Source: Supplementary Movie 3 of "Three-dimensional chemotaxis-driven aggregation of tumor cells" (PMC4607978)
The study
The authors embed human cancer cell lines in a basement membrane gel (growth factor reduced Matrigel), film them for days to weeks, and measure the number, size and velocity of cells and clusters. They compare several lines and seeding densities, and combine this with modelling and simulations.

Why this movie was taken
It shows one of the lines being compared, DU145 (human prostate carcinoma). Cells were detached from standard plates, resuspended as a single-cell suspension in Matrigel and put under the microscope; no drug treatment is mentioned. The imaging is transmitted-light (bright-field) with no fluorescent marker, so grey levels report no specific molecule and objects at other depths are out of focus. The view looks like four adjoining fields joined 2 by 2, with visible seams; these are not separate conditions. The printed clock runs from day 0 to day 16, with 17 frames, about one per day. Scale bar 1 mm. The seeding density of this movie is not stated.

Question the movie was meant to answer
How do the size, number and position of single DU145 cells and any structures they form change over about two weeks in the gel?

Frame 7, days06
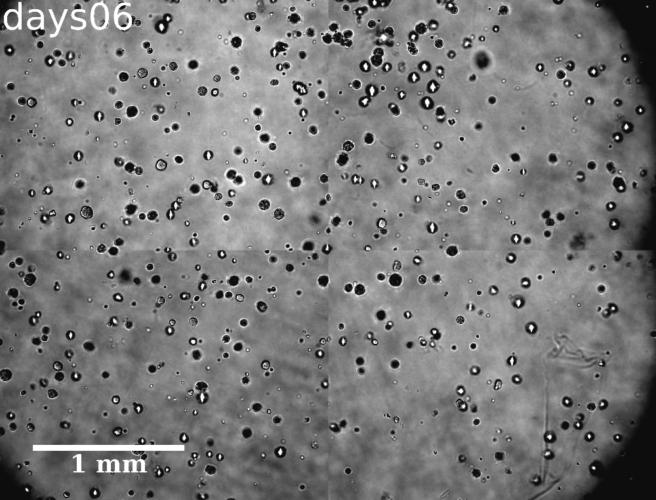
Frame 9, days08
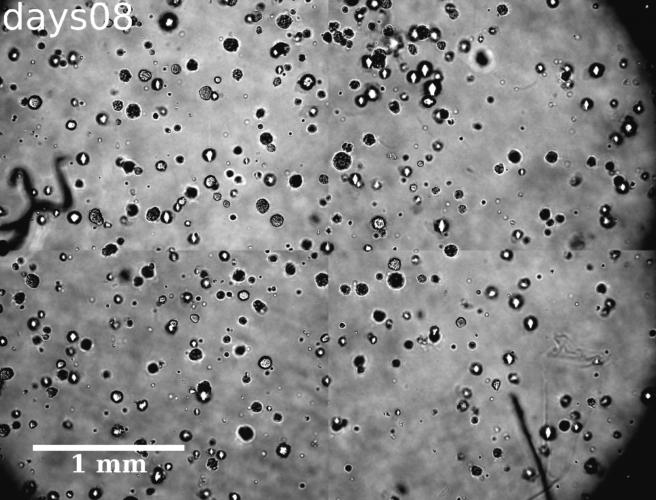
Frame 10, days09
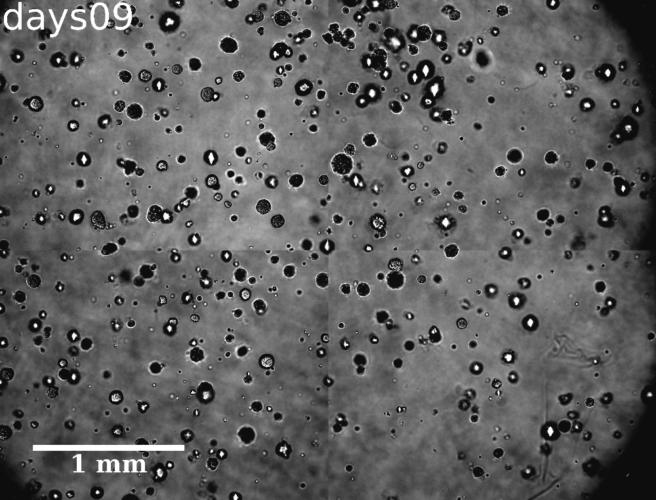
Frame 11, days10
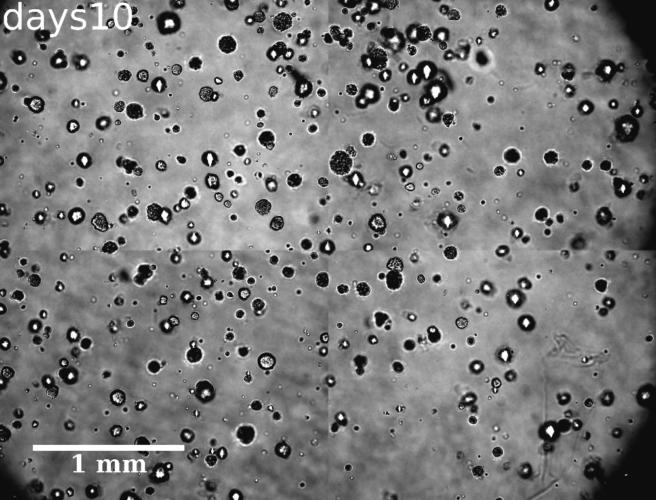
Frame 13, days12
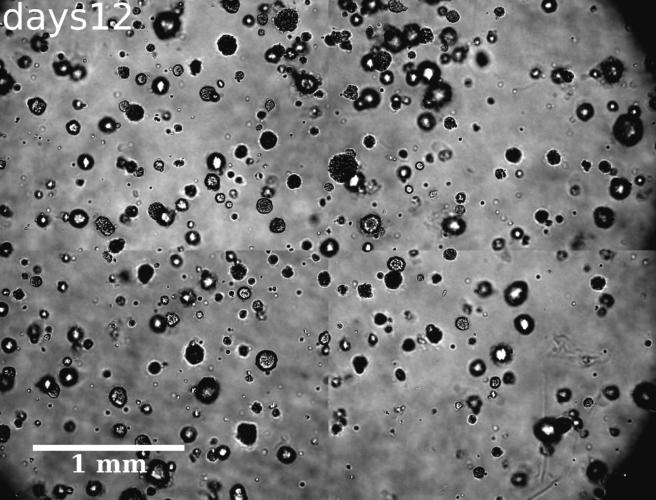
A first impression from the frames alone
Stationary colonies make abrupt approaches just before contact. The right-edge pair stays about 130 µm apart centre to centre through day 5 and is about 90 µm apart at day 6, with the upper body apparently shifting about 90 µm while those around it barely move. The lower two chain colonies approach by roughly 25 to 35 µm in a day. Expansion alone should not bring centres together. Waiting followed by a jump suggests a trigger, such as a matrix tether or a thin cell bridge reaching the partner, but daily sampling cannot exclude misidentification or gel slip.

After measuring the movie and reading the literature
A few "static" prostate tumor colonies do move
In a gel culture where the authors say DU145 colonies do not move, four colonies that I checked by eye, out of roughly 160-190 measurable per frame, shifted 64-87 micrometres in one daily interval, but only one of the four ran into its nearest neighbour in that step, and why they moved is untested.

First, what went against the finding. Its proposed trigger, a tether or cell bridge, cannot be tested with daily bright-field frames. Its two named examples do not show a wait followed by a jump into contact. The edge jump points 45 degrees off the partner, the pair then widens, and fusion comes three frames later. The lower chain pair closes gradually from frame 10. Neighbour pairs in general do not approach, though that test omits the step in which a pair fuses.

What is seen is narrower. The upper edge colony does move 85-87 um between frames 6 and 7, while ten neighbours stay within 20 um of their common shift. A faint mark stays where it had been, well above the texture elsewhere around the body. Three more colonies, checked by eye and against 5-19 neighbours each, move 64-71 um in an interval. That makes four bodies, where roughly 160-190 are measurable per frame from day 5. It is a minimum, not a rate: my automatic detectors missed the edge jump.

Do they go to partners? One of four does. The top-right body heads within 7 degrees of a small neighbour, closes from 91 to 28 um, and the small body is then gone. This supports the reader's general idea in one unnamed case, although that body was already moving and went on for another 63 um. The upper-left body, still at first, runs toward a lower body over two intervals and stops short. The lower-left and edge bodies do not head for their nearest body.

The same stricter detector flags 9 of 1,598 body-steps in DU145, 0 of 719 in LNCaP and 31 of 818 in PC3. These are raw hits; in DU145 only three steps, from two bodies, are clean. I take the order only, and LNCaP's zero is not proof.

The source says DU145 clusters 'do not move or aggregate' and merge rarely by pure growth. This holds for most colonies but not all. At 3.6 um/h the edge motion lies within the speeds plotted for PC3, so 'abrupt' may reflect daily sampling. Cells that bridge and pull aggregates together in Matrigel are already described (PMC4366230), and so is movement of a minority of organoids (PMC6514079).

I think slow crawling of a few colonies is likeliest (about 60%), with single bodies dislodged at medium change (20%) the main rival. What remains new is small: some DU145 colonies move in this assay. Hourly z-stacks with beads would decide the cause.

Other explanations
1. Tether or cell cable: known in other lines. For the named edge event 10% (45 degrees off, stops, widens, no bridge visible). For the top-right body, which went straight to and absorbed a small neighbour, 30%, but it then moved on another 63 um. For the lower chain pair or the C-A-B convergence 25%. Not testable here. 2. Gel slip: excluded locally for the four bodies; fieldwide shrinkage of 0.1-0.4% per frame is about 0.5 um over 130 um. Dislodging of single bodies at daily medium change, with sinking: open, 20%. 3. Body swap, first one fading: the mark itself could be the faded body; 10% for edge, lower for upper-left, whose texture is recognisable over frames 10-13. 4. The authors' chemotaxis model predicts faster motion toward the nearest cluster: 2 of 4 bodies head to a near body at some step, 2 do not; pair statistic shows no approach; 10%.

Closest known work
PMC4366230 (opened, passages), nearest: tumorigenic aggregates in Matrigel are drawn together as facilitator/probe cells touch and contract, with the smaller aggregate's centroid translocating. Same: whole aggregates move before coalescence, and the proposed trigger. Differs: other lines, dense 3D imaging; my passages gave no DU145 hit. PMC6514079 (opened, first part): about 10% of chicken intestinal organoids move through Matrigel at 10-20 um/h and some fuse; normal tissue, faster. PMC5338862 (opened, passages): melanoma coalescence. PMC4607978 (source, opened): PC3 moves, DU145 said not to. Left as new: only that some DU145 colonies move in this assay.

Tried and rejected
First NCC detector and the later vacated-site detector both missed the known edge jump, so neither is used to prove absence or a rate. The nine DU145 hits in a check are two clean bodies (three steps: upper-left twice, top-right once), with the rest growth, merging, mismatches or unclear. The list of 25 in a check is similarly mixed. Footprint test: first version returned zeros by a mask error; ring test is clear only for the edge body, not at top-right (0.177, 0.205 versus ring maxima 0.413, 0.213), modest at lower-left (0.171 versus 0.123) and not run at upper-left: 1 clear of 3 tested. Neighbour distances in a check latched to wrong objects in several frames and were not used. No seeding-density, z or between-day data exist to test a tether.

